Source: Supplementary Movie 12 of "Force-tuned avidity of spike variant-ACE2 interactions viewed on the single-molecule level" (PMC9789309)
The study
The authors use high-speed atomic force microscopy (AFM), single-molecule force spectroscopy and molecular dynamics simulations to examine how SARS-CoV-2 Spike trimers, from the Wuhan-1 reference strain and from variants, move and interact with the receptor ACE2.

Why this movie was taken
It belongs to the variant part of the study (Movies 12 and 13), in which variant Spike was imaged with ACE2. From the order in the text this one should be the Delta variant and 13 Omicron (B.1.1.529); the file does not label the variant. There are no cells. Purified Spike trimer was deposited on mica and, according to the methods, imaged in buffer containing free soluble human ACE2 (10 µg/ml). It is a single panel without fluorescence; colour is AFM topography, normally dark for low and bright for high. The particles are not labelled, so which are Spike or ACE2 is not marked. The printed clock runs from 0 to 132.495 s over 364 frames, about 0.365 s per frame. Scale bar 20 nm; field about 100 nm wide.

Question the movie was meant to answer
How do variant Spike trimers and ACE2 behave together over time on the surface?

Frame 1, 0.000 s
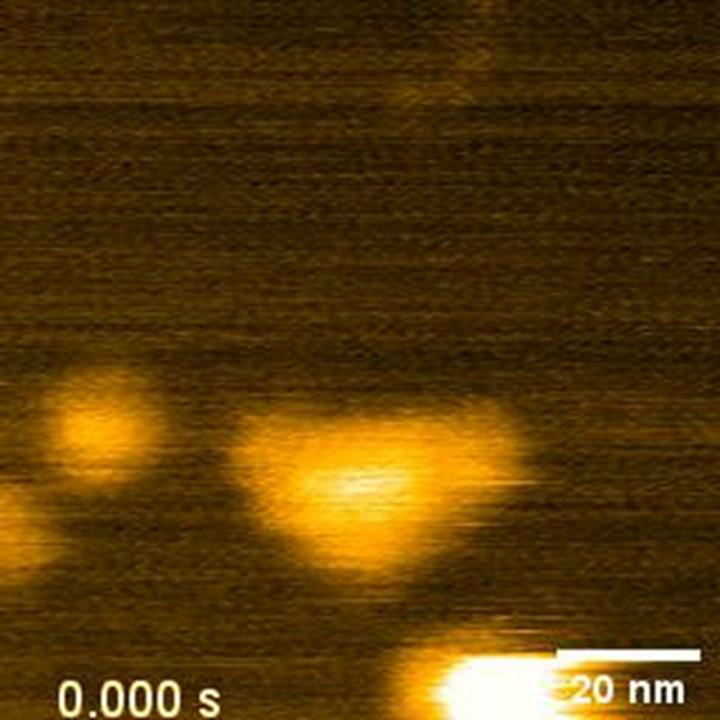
Spike is the fusion protein of SARS-CoV-2. It is a trimer, and each of its three subunits carries a receptor-binding domain that can tip between a buried "down" and an exposed "up" position. From other work, ACE2 can engage only an "up" domain, so one trimer can hold up to three receptors, and binding favours opening and loss of S1 on the way to fusion. Here purified variant Spike (probably Delta) lies on mica with soluble ACE2 in the buffer, and the AFM tip reads height about three times a second. The experiment asks whether receptors stay on the trimer, exchange or let go, and how far the trimer flexes.

At the start, the best candidate for Spike is a three-cornered particle about 40 nm across and 25 nm deep, highest at its centre, with three blunt lobes. That fits a trimer with its three S1 arms splayed over mica around a taller core. Its width does not require bound ACE2: without receptor, Delta Spike on mica reaches about 18 nm from its centre to each receptor-binding domain tip (PMC13528683), or roughly 36 nm across, and tip broadening adds more. The separate rounded particle, roughly 16 nm across, could be free ACE2 or a Spike fragment. A much taller body at the field edge is probably an aggregate or another complex. One frame cannot show binding.

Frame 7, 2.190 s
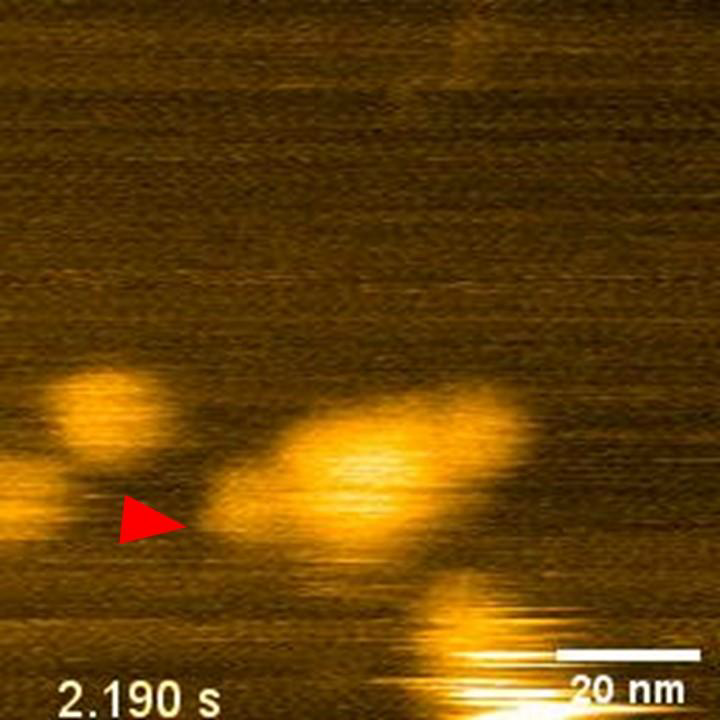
One arm of the trimer swings on a sub-second scale, while the core and the opposite arm hold their place. The corner nearest the rounded particle at 0 s gives way by 0.365 s to a lower lobe on the same flank, which persists to 1.095 s. At 1.460 s the low site is almost empty and the upper corner is back, and by 1.825 s the lobe is low again, extended at 2.190 s. Because corner and lobe replace each other, they are more likely one arm in two positions than a receptor lost and regained. The authors' arrowhead turns from red to white when the low site empties, then orange and red again, so it probably marks ACE2 as bound, released and re-attached.

The speed argues against exchange with solution. At roughly 100 nM ACE2, published Delta on-rates of about 5 × 10^4 to 4 × 10^5 per molar per second (PMC13528683, PMC9261887) put a fresh arrival at about 24 s to 3 min. Spike arms without receptor sweep arcs at roughly 30-48 nm/s on mica (PMC13528683), fast enough for this. So a flexible receptor-binding domain probably swings, alone or carrying ACE2 and possibly nudged by the tip. The separate rounded particle stays apart, so it is not the source of the lobe.

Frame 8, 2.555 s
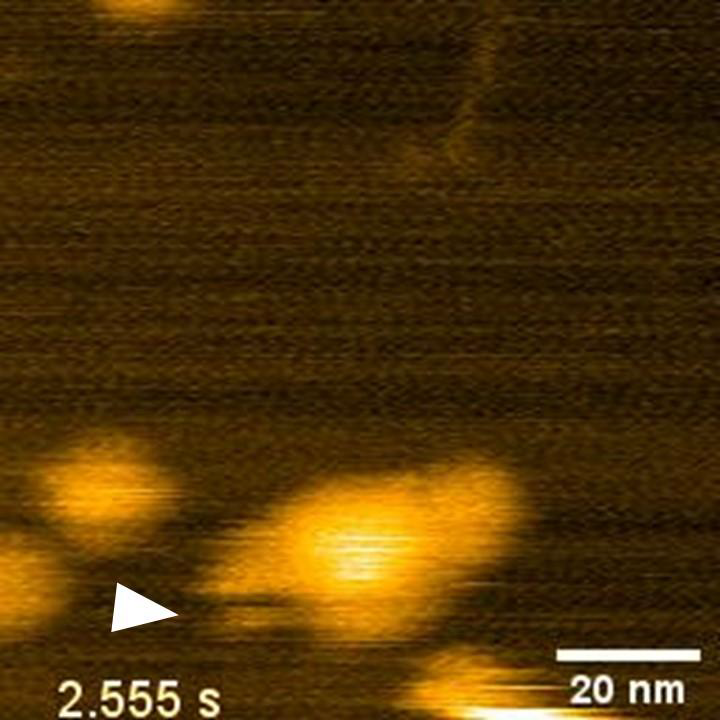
The mobile arm changes position within a single scan, while the trimer's core and opposite arm hold their shape. The lobe that was one rounded body at 2.190 s is now a tapering wedge against the core, then a few empty scan lines, then a faint, lower strip farther along the same flank. Because the tip records lines one after another, this break suggests that the lobe moved out from under the tip and partly returned within roughly 5 to 10 ms. The joint shift of all the particles by about 10 nm is drift, not migration of Spike.

That is far too fast for a new ACE2 to arrive from solution, which strengthens the case for a swinging receptor-binding domain or a receptor held on it, perhaps pushed by the tip. The authors' arrowhead is white although part of the lobe remains, so white may mark contact judged loosened or broken during the scan rather than complete disappearance. Release into solution is not shown.

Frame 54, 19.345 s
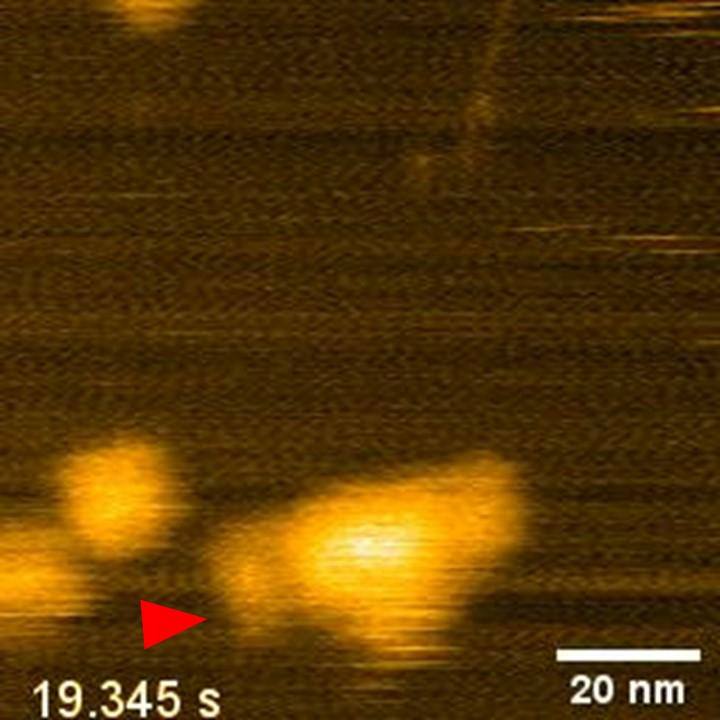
The Spike trimer swings its flank arm repeatedly over about 17 s, but nearly always returns it to the same low position. The arm tilts up at 5.110 s and by 5.475 s is a distinct rounded lobe some 15-20 nm from the low site, which is empty; by 5.840 s it is low and ragged again, so this displacement lasts two scans at most. At 6.570 s a small bead stands out on the low side, barely joined to the core. The flank is ragged at 8.030 s, a nub at 10.950 s, and shows no separate lobe at 13.870 s; a small lobe reappears low at 16.425 s and extends by 19.345 s, while the core and opposite arm persist.

Spike arms without receptor sweep arcs of this size and speed (PMC13528683), so the lobe need not be ACE2, although a retained ACE2 may ride on the arm. Repeated returns to one flank fit this better than exchange with solution. The merged state could be close docking or loss of ACE2. White arrowheads at 2.920, 5.110, 10.950 and 16.060 s are each followed in the next scan by orange, so orange probably marks re-attachment. Red arrowheads also point to the opposite arm at 6.205 and 14.965 s, so the authors may place a second ACE2 there.

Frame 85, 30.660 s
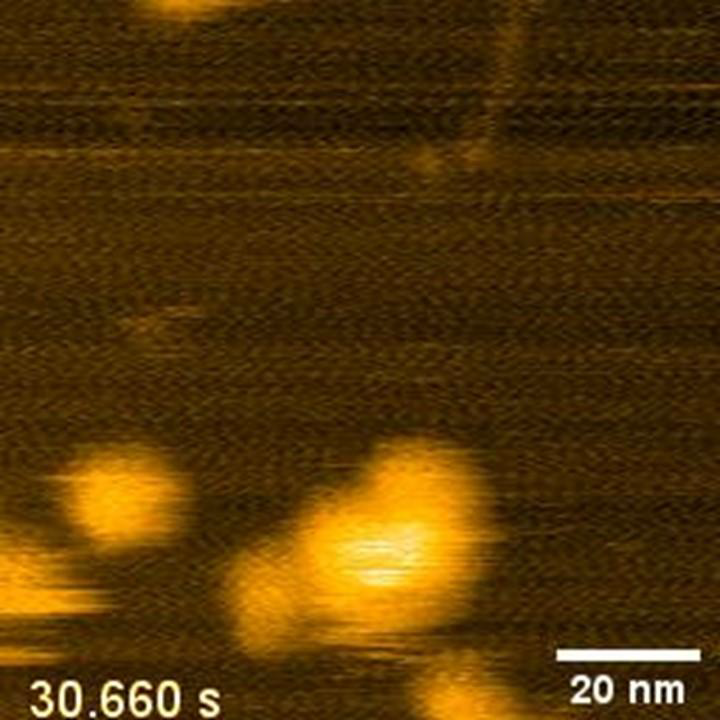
The mobile arm goes through another cycle against the Spike trimer, joining the core and then separating again. The flank lobe seen at 19.345 s merges by 21.170 s, and through 24.820 s the trimer is one compact, elongated body. It emerges low and faint from 26.645 s (red arrowhead), and from 28.835 s a notch sets it apart, still touching the core. While merged, the body bulges toward that same flank, which favours close docking of the arm, with or without ACE2, over release. At roughly 10 by 15 nm the lobe fits ACE2, but a splayed S1 subunit would look similar.

The opposite arm is mobile too. The authors' arrowhead on it goes from red at 20.805 s to white at 21.170 s, orange at 21.535 s and red at 21.900 s, so they probably read a release and re-attachment there, although only a faint tip blur marks it. At 29.200 s this arm swings from its outward pose to a rounded upright knob within one scan, while the core stays put, and it is still upright at 30.660 s. It is probably another flexible S1 arm, perhaps carrying ACE2. Streaks from a loosely held neighbour reach the trimer's lower edge at 27.010 s, but it has not visibly joined.

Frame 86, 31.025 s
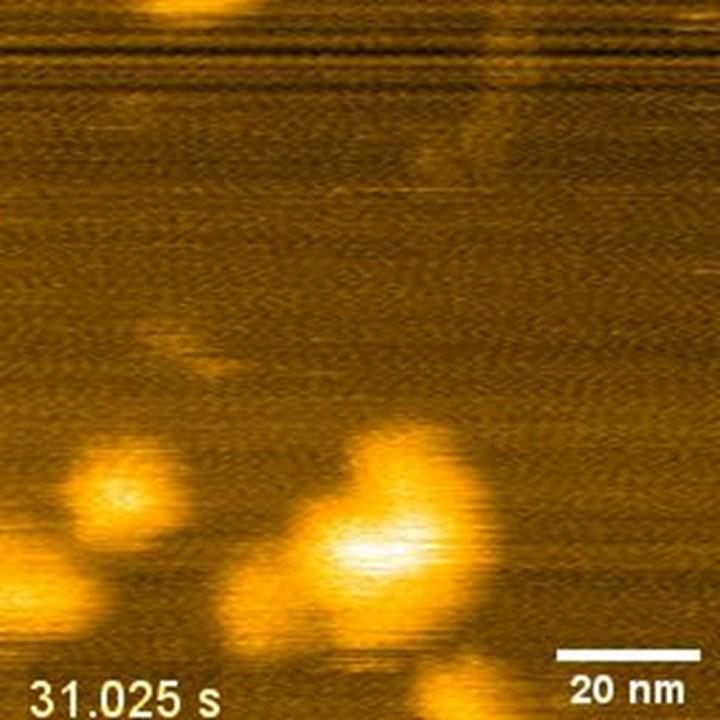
The trimer keeps its partner in contact across this single scan, and the complex changes little. The flank lobe stays joined to the core at nearly the same place and size, with a clear notch between it and the core's lower edge, so the separated but touching state that appeared around 28.8 s has now lasted about 2 s. That fits a retained ACE2 or a splayed S1 arm better than a brief encounter, but does not tell them apart.

The opposite arm shifts its tip by about 3 nm and its shoulder against the core sharpens, while the separate rounded particle stays put, so drift does not explain it. This is probably small flexing of an S1 arm, though it is near the frame-to-frame flicker. The core's brighter centre is not evidence of opening, because the bare mica brightens too. The previously streaky particle at the field edge is now smoother, suggesting it was held more steadily during this scan; it has not joined the trimer.

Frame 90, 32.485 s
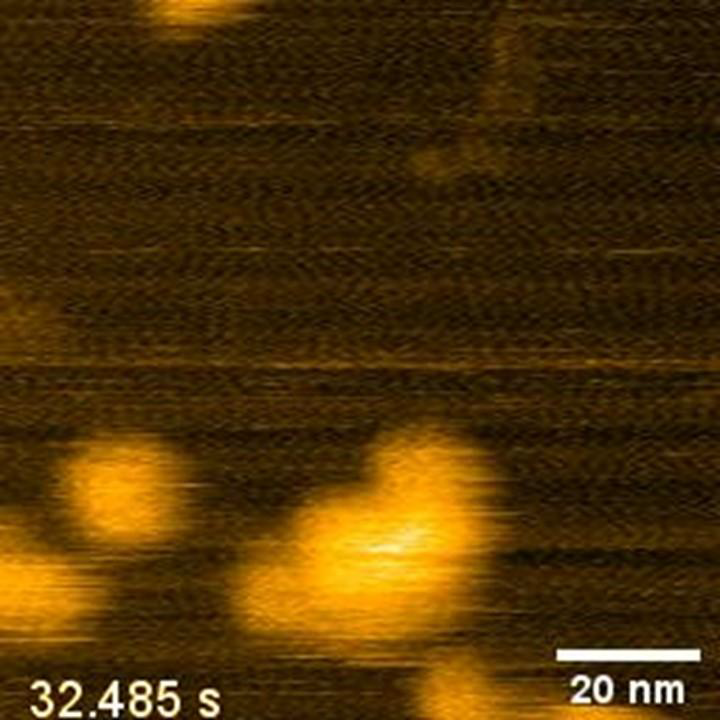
The trimer draws its flank partner in against the core again without letting it go. The notch seen at 31.025 s persists at 31.390 s but has filled by 31.755 s. The lobe still juts sideways at 32.120 s, then at 32.485 s shares a smooth lower edge with the core. Its centre moves only a few nanometres, so this is probably a retained ACE2, or a splayed S1 arm, rocking on its attachment. The separated but touching state thus lasted roughly 2.5 s, and contact with the core is never visibly broken.

The opposite arm swings about 3 nm away from this lobe over successive scans, deepening its notch with the core while the separate rounded particle stays put. This progressive shift strengthens the case for real flexing at 31.025 s. Two arms moving together might hint at coupling through the core, but one instance cannot show it. The particle at the field edge changes shape and nearly disappears at 32.120 s before returning, so it is still loosely held and has not joined the trimer.

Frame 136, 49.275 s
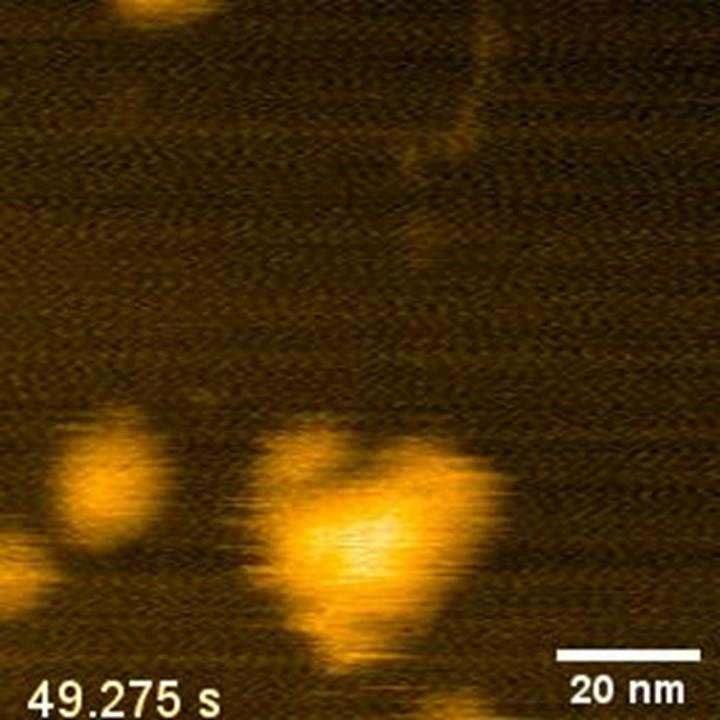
The Spike trimer throws its flank arm upward twice in this interval, once for a single scan and once at its end. At 33.945 s the opposite arm is a tall, necked knob and the flank lobe is broad, with red arrowheads on both. The flank lobe stays on its low side, often ragged, through 40.880 s. At 41.245 s that site is nearly empty, the upper corner is back and the arrowhead turns white; at 41.610 s the lobe is low again (orange). It holds through 48.910 s, then within one scan the low site empties, and at 49.275 s a lobe about 12 nm across touches the core some 20 nm away, across a notch from the opposite arm. The separate rounded particle remains, so it did not supply this lobe.

A move within 0.4 s is far quicker than arrival of a new ACE2 from solution. No arm is left at the low site, so the arm itself probably swung, with or without a receptor, rather than a receptor hopping from one domain to another.

The opposite arm swings outward at 35.405 s, is a rounded knob at 46.355 s, then turns outward again, confirming reversible flexing. A tapered lower projection, visible at 43.800 s and clearer at 49.275 s, may be a third S1 arm, though it could be displaced ACE2.

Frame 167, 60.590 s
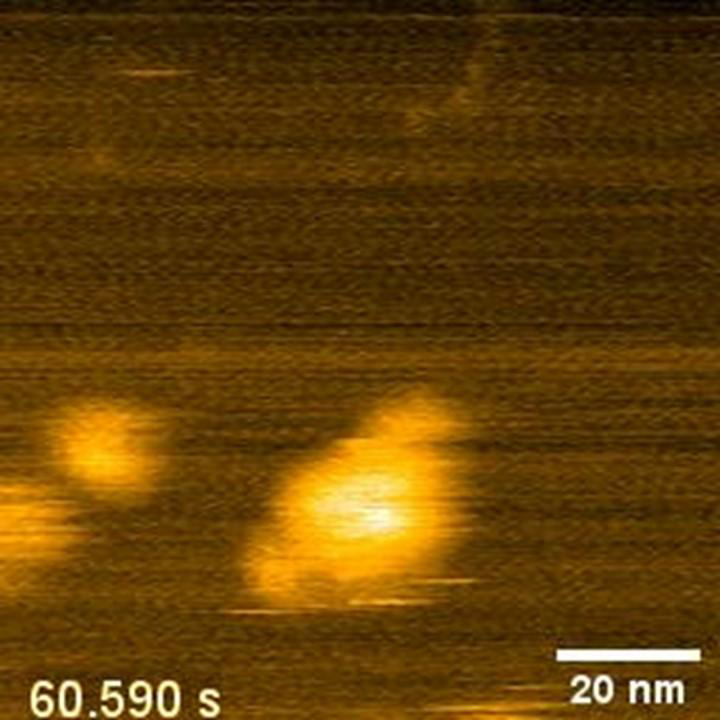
The Spike trimer swings its flank arm back to the usual low position, reversing the rearrangement seen at 49.275 s. The displaced lobe stays high through 51.830 s, edging back toward the flank over successive scans, and is low again by 52.195 s. These intermediate positions favour a tethered arm, with or without ACE2, over release and a new arrival. The opposite arm reaches outward at about 50.4 s (red arrowhead) but turns upright only at 52.925 s, after the flank arm is already back, so rotation of the whole trimer does not explain the change.

The lower projection coexists with the flank lobe at 52.925 and 56.575 s, making them separate structures and supporting a third S1 arm. At 54.385 s streaks from the neighbour below reach this projection for one scan. The flank arm folds against the core at 55.115-55.845 s and stands out again by 56.210 s, when red arrowheads mark both arms. It then packs closely by 58.765 s, leaving a small nub at 60.590 s as the opposite arm narrows to a knob. Isolated streaks beneath the trimer probably reflect a loosely held lower arm or tip disturbance; release is not shown.

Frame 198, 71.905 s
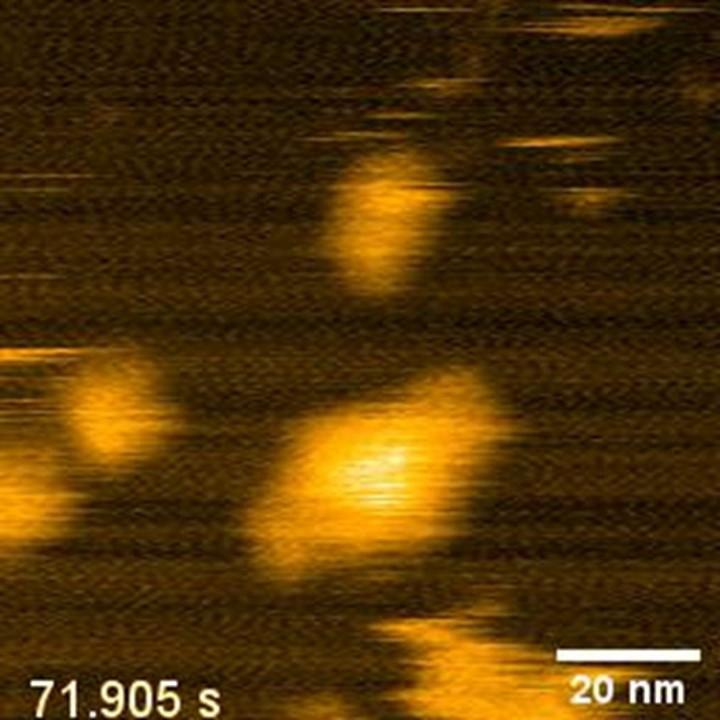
A new particle moves freely over the mica and comes close to the Spike trimer, but no stable binding is seen. A fragmentary body appears beside the separate rounded particle at 62.415 s, and streaks farther off at 66.430 s suggest loosely held protein. From 66.795 s a whole particle about 17 nm across is resolved. If it is the same one, it moves some 25 nm to sit a few nanometres from the opposite arm at 70.080 s, then backs off by 71.905 s. It is probably ACE2, though an S1 fragment would look similar.

This weakens my argument against exchange: a receptor pool sliding on the surface could reach Spike faster than one arriving from solution.

The flank partner stands out as a necked knob at 61.685 s, then stays packed against the core for the rest of the interval. The opposite arm lengthens and swings, looks blunt during the close approach, then extends again, as it has before without a visitor. The lower projection is no longer distinct; it may have folded in or been lost, so my third-arm reading is less secure.

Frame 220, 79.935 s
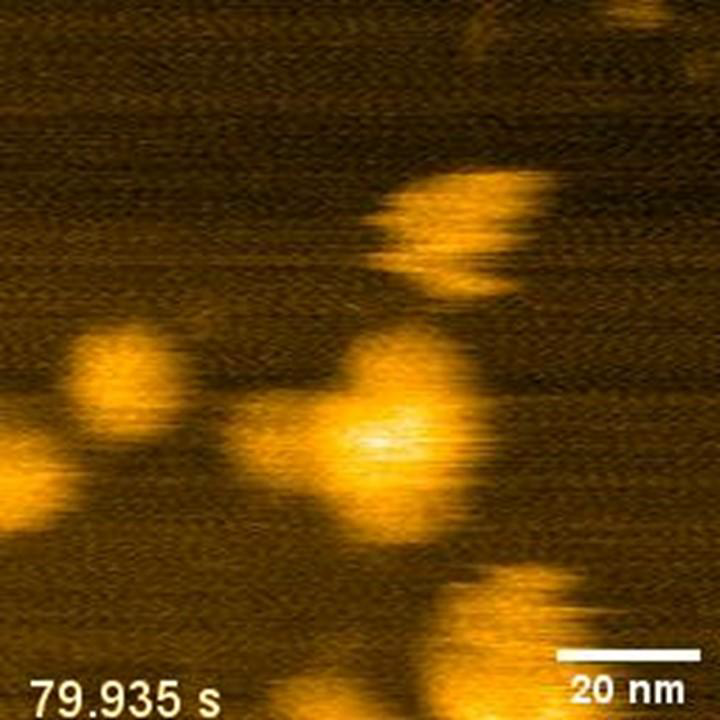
The Spike trimer loosens its flank partner and moves it to a new position, opening from a compact body into three clear arms. The partner is ragged at 74.460 s and packs in again by 75.920 s. By 77.380 s the whole flank is streaked, as if swinging beneath the tip. At 77.745 s a lobe sits about 16 nm higher on that flank, only a streak is left at the low site, and the arrowhead turns white. The lobe stays high through 79.205 s, and from 79.570 s it has swung partway back as a rounded, ACE2-sized body joined by a short neck. Because the high lobe is joined to the core, the white scan more probably shows the arm swinging, with or without ACE2, than a receptor leaving. The opposite arm moves in the same sense both times, but the lower projection barely follows, so flexing must add to any trimer rotation.

That lower projection now coexists with both other lobes, which restores the third-arm reading I had doubted.

The visiting particle keeps changing outline, retreats by 78.475 s, then returns to within about 4 nm of the opposite arm. Proximity alone has not produced stable binding; its orientation, a closed or occupied domain, or a non-ACE2 identity could explain this.

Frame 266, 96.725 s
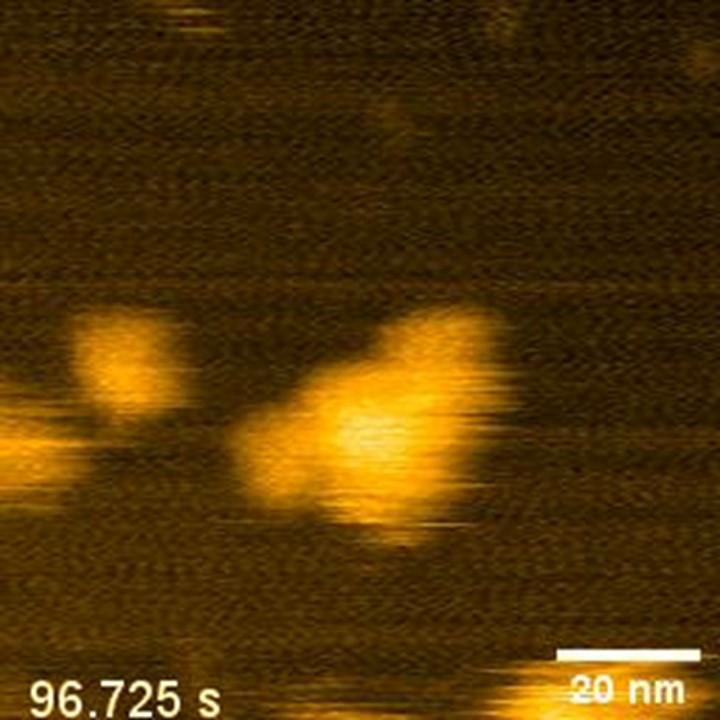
The Spike trimer sweeps its flank arm up beside the opposite arm and back again, while the visiting particle leaves without binding. The arm is marked as re-attached at 81.395 s (orange) and is ragged at 82.855 s. At 85.410 s it stands out as an elongated lobe with only a narrow connection to the core (red). It then climbs over successive scans from 86.140 s, stands next to the opposite arm at 86.870 s, comes down through 87.235 s and is low again by 87.600 s. This arc of about 50 degrees, sampled step by step over some 1.8 s, is the clearest sign so far that the lobe is a tethered arm, carrying ACE2 or not. It then becomes a small, necked lobe and stays low to the end of the interval.

The lower projection is marked red at 95.265 s, white at 95.995 s and orange at 96.360 s, so the authors may place ACE2 on this third arm too.

The visitor withdraws about 20 nm by 82.855 s, lingers, streaks toward the field edge at 85.775-86.140 s and is gone by 86.505 s, so it probably slid out of view. The opposite arm gains no lasting bulk and keeps flexing, thinning and extending at 93.805 s. A loosely held body beyond the lower projection comes within a few nanometres at 88.330 s, then retreats: a second close approach without capture.

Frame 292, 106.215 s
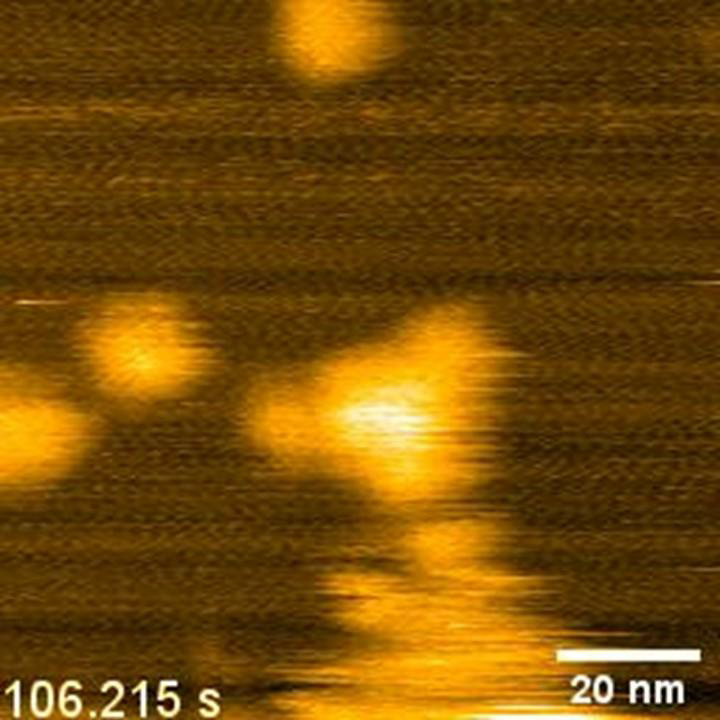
The Spike trimer holds its flank partner while a large, loosely held neighbour repeatedly advances on its lower projection without lasting capture. That body, probably the one that approached at 88.330 s, is back by 98.185 s. Streaks join it to the projection for one scan at 100.375 s. It nearly meets the projection at 101.470 s, retreats at 102.930 s, then almost touches again at 104.755 s. By 106.215 s a knob about 11 nm across faces the projection over a gap of at most about 3 nm. The body is too big for a single ACE2. It may be another Spike, a Spike-ACE2 complex or an aggregate, with the knob a mobile arm or a separate receptor. Its streaks imply motion beneath the tip, so contacts may be briefer than a scan.

The flank partner turns ragged at 102.930 s, then settles as a smaller, necked lobe, pivoted only 2-3 nm relative to the core. The opposite arm shortens into a blunt shoulder and extends again from 105.485 s (red arrowhead), its familiar reversible flexing. Another particle enters at the field edge, far from the trimer, by 102.200 s and stays away; it is only partly in view, so its size is uncertain.

